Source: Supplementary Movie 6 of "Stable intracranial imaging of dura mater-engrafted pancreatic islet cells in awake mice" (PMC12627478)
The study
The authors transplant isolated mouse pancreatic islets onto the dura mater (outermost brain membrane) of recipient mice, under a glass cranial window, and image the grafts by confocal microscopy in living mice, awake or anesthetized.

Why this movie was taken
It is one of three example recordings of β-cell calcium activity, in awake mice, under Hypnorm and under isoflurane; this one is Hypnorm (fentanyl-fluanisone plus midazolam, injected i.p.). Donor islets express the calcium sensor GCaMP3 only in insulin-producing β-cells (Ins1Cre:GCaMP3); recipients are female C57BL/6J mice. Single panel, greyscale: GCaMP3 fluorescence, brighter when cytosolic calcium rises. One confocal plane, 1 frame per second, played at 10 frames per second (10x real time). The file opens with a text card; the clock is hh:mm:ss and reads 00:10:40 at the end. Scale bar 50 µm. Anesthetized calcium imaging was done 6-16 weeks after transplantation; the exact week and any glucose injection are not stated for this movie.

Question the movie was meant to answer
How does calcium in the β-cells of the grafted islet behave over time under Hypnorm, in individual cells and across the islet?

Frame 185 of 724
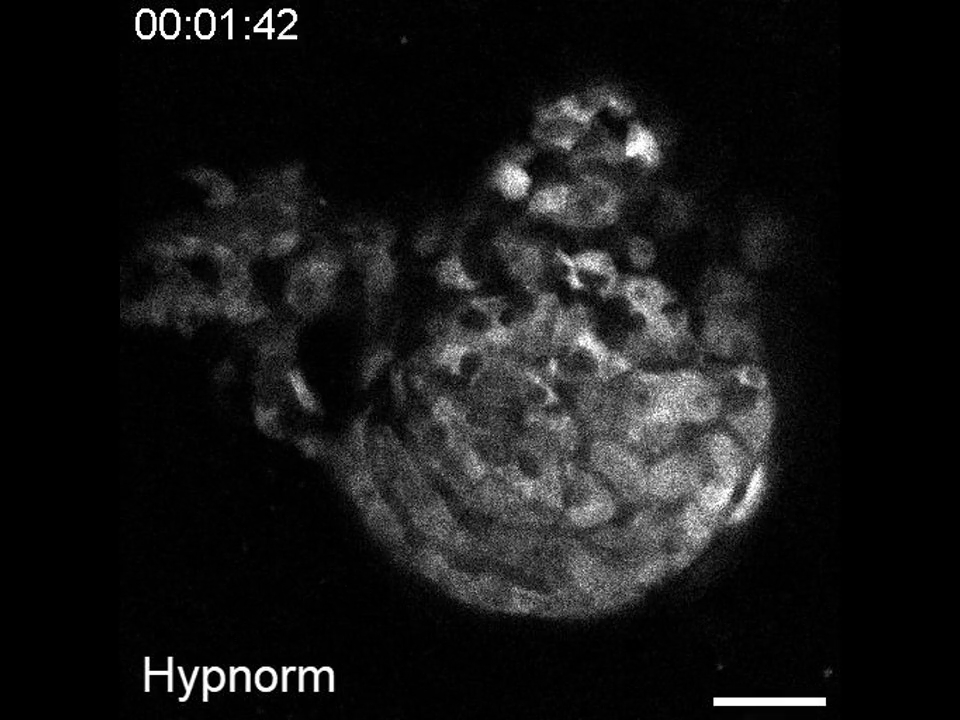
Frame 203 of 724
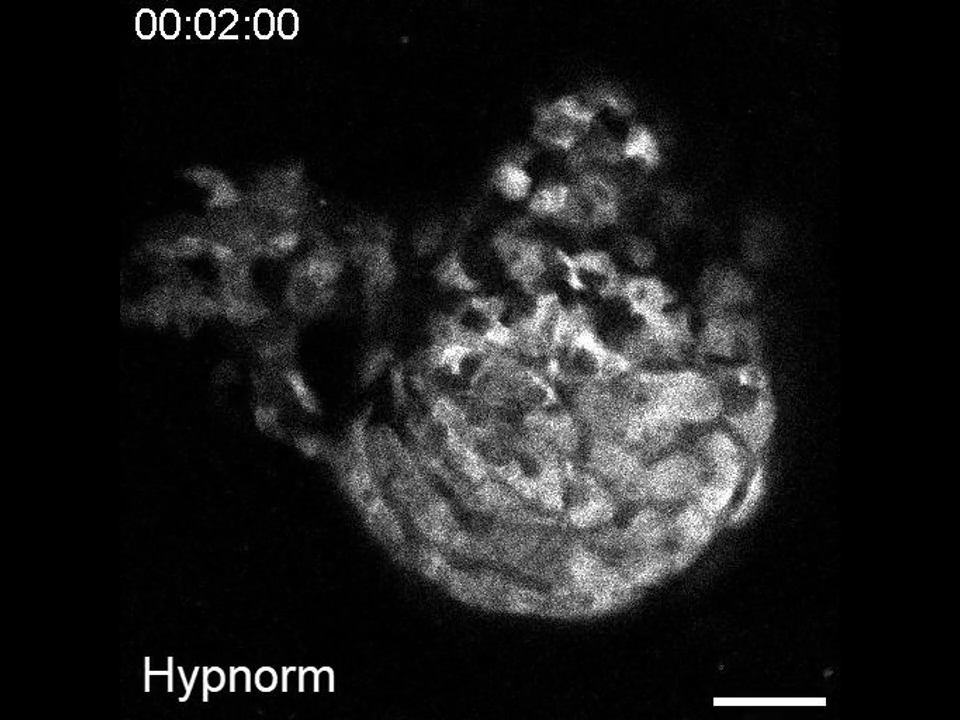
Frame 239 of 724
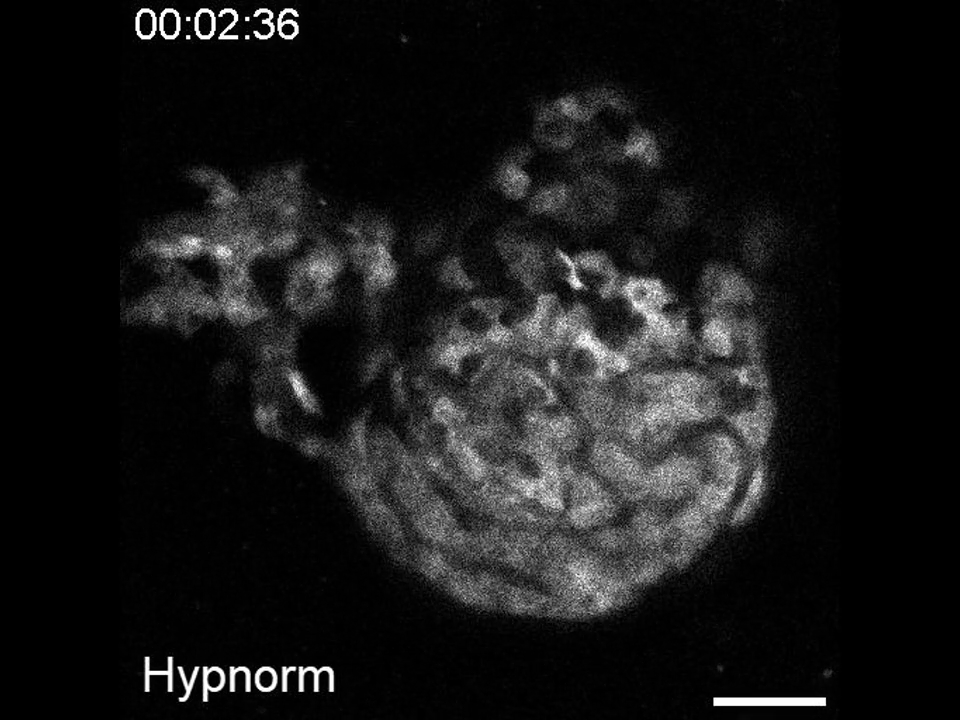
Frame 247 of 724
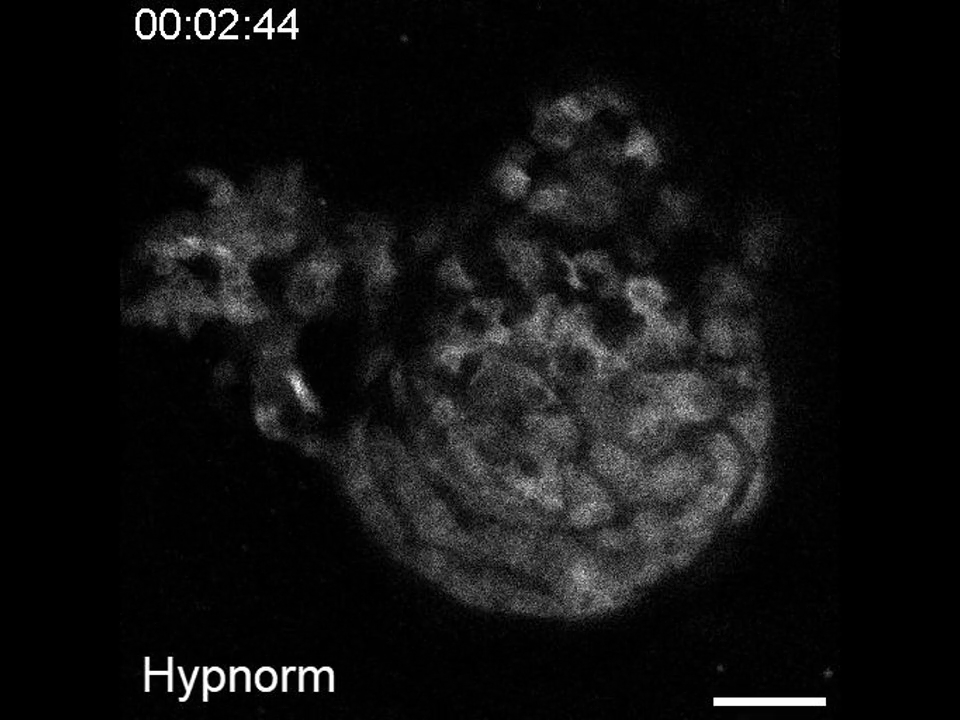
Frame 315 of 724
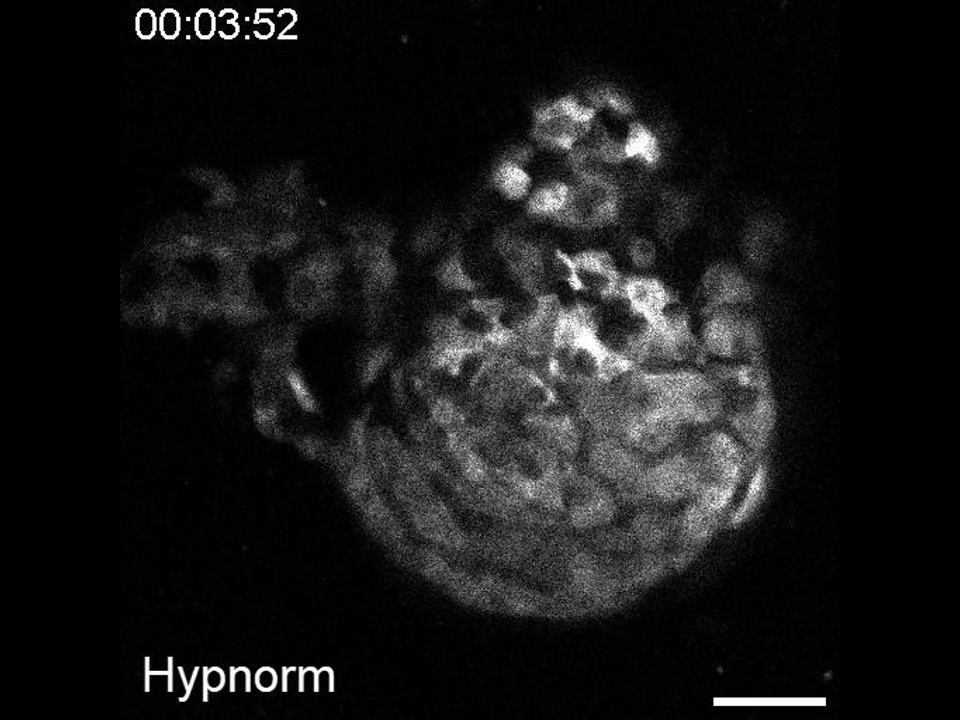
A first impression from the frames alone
Two parts of one graft run slow calcium rhythms at different rates and slip through nearly opposite phase. Seen in frames: main-body onsets near 1:40, 3:40, 6:14 and 9:34 move further apart (about 2.0-2.1, then 2.6-2.7, then 3.3-3.4 min). The cluster's onsets stay about 1.8-2.3 min apart. The cluster leads at first, is high while the body is low at 8:14-8:56, and is rising again with the body by 10:00. Established: connexin-36 coupling normally synchronizes slow oscillations within a mouse islet. Inference: the cluster and body are weakly coupled oscillators that can lose phase lock, or they are partly or wholly separate units, perhaps two islets grafted side by side. A shared blood glucose or a single drug level cannot by itself explain slowing in only one of them.

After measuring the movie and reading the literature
Part of an islet graft gains one beat
In one recording under one anaesthetic, a small group of insulin cells at the edge of a grafted islet completed four calcium cycles while the main body completed three, passing through opposite states, whereas in one recording each of the same graft awake and under isoflurane the two parts kept equal beat counts.

What is untested comes first. No movie shows whether the cluster touches the body, there is one recording per state, and the slip was seen once. Neither coupling nor a Hypnorm effect can be claimed.

Slow calcium waves in mouse islets normally involve the whole organ, because beta-cells are electrically coupled. Here the round body obeys: 219 of 219 tiles rise four times, at 107, 243, 401 and 590 s, with lengthening intervals. The cells at the upper edge rise five times, at 84, 209, 352, 461 and 592 s, in 38 of 42 tiles. They lead by 23, 34 and 49 s, rise once more while the body is still high, stay high while the body is silent (0.94 against 0.05 of range), and start together with it on the last rise. The counts hold at 8 of 8 settings, and drift, saturation or frozen frames do not explain them. The recording ends soon afterwards, so renewed locking is not shown.

Movies 5 and 7 show the same graft, as the authors state in review. There the counts are equal, 4:4 awake and 6:6 under isoflurane. Awake leads are 3, 10, 5 and -3 s; isoflurane leads are -20, 27, 6, 12, 5 and 5 s. A differently framed graft field stays synchronous by region for an hour.

Weak or conditional linkage fits best, but not firmly. Independent oscillators with the measured periods and spread would stay as close in 30% of simulations awake and 16% under isoflurane; adding a random starting phase gives about 4% and 7%. Interval correlations are of opposite sign, and Hypnorm state agreement is only 57%. Two islets side by side therefore remain a serious rival: ten were placed in one small droplet, and a left wing has its own rhythm. Against a simple split, one cell in the cluster mostly follows the body and one among body cells follows the cluster.

The paper plots these cells. Its Fig. 4f Hypnorm overlay contains the stray traces without separating regions, and the text reports a mild, non-significant effect on synchrony. A referee noticed the poor exemplar. Regional asynchrony in vivo is known in Robo-deficient islets, and rotating leaders in isolated ones. In ten searches I found no graft without such a mutation shown with equal regional counts in some recordings and an extra regional cycle in another. Regional analysis of the paper's seven Hypnorm islets would be the next test.

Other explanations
1. Two (or, with the wing, three) separate or partly fused islets without electrical contact and with similar periods: about 35%. FOR: ten islets were placed together in a droplet of about 5 microlitres; narrow necks in this plane; the wing has its own pattern; the chance simulation does not exclude it. AGAINST: equal counts in two recordings and crossed allegiance of cells at the border.
2. One continuous islet with a wave origin that rotates: about 7%. FOR: known in isolated islets (PMC11820133). AGAINST: this keeps equal counts; here they are 4 and 5.
3. Local flow or drug delivery changing one region's period: below 10% as sole cause. Not measured, and can coexist with 1 or with weak linkage.
4. Imaging artefact: below 2%.
One shared glucose or drug level cannot alone hold two regions in opposite states; with different regional sensitivity it could help unlock them.

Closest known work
NEAREST, PMC8289414 (opened, passages): Robo beta-KO islets in vivo under isoflurane. Some show spatially distinct areas synchronous with neighbours but not with distant regions; the pattern is likened to heterozygous Cx36 mutants; control islets are almost wholly synchronous. Same: regional asynchrony within one islet in a living mouse. Left as new: a graft from donors without a coupling or architecture mutation, equal counts in two recordings and one extra regional beat in a third.
PMC11820133 (opened, passages): isolated islets in 3D, peripheral leaders, wave axis that rotates. Same: a peripheral zone leads and leaders vary. Differs: no regional count difference in the passages read.
PMC9240067 (opened, passages): alpha and beta cells as coupled oscillators with unequal winding numbers. Differs: two cell types, not two beta-cell regions.
PMC11996457 (opened, abstract only): networks stable for seven days in eye grafts under normal glucose.
Not opened, titles and abstracts only: PMC10803032, PMC8118513, PMC5743929, PMC11177084 (network heterogeneity, coupling, in vivo connectivity).

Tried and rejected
Constant lag: rejected, lead 23, 34, 49 s and then an extra beat. Equal cycle length: rejected at 8 of 8 settings. Drift, saturation, frozen frames: rejected. Asynchrony whenever this graft is imaged: rejected for cluster against body. Regional asynchrony in all grafts: not seen in movies 9 and 10, with the same kind of regional measurement at 7 s sampling. A clean border: rejected. My earlier statement that the cluster always leads by 4-12 s awake: withdrawn, it leads in 3 of 4 cycles and trails in the fourth. Chance as the source of equal counts: tested, not rejected.

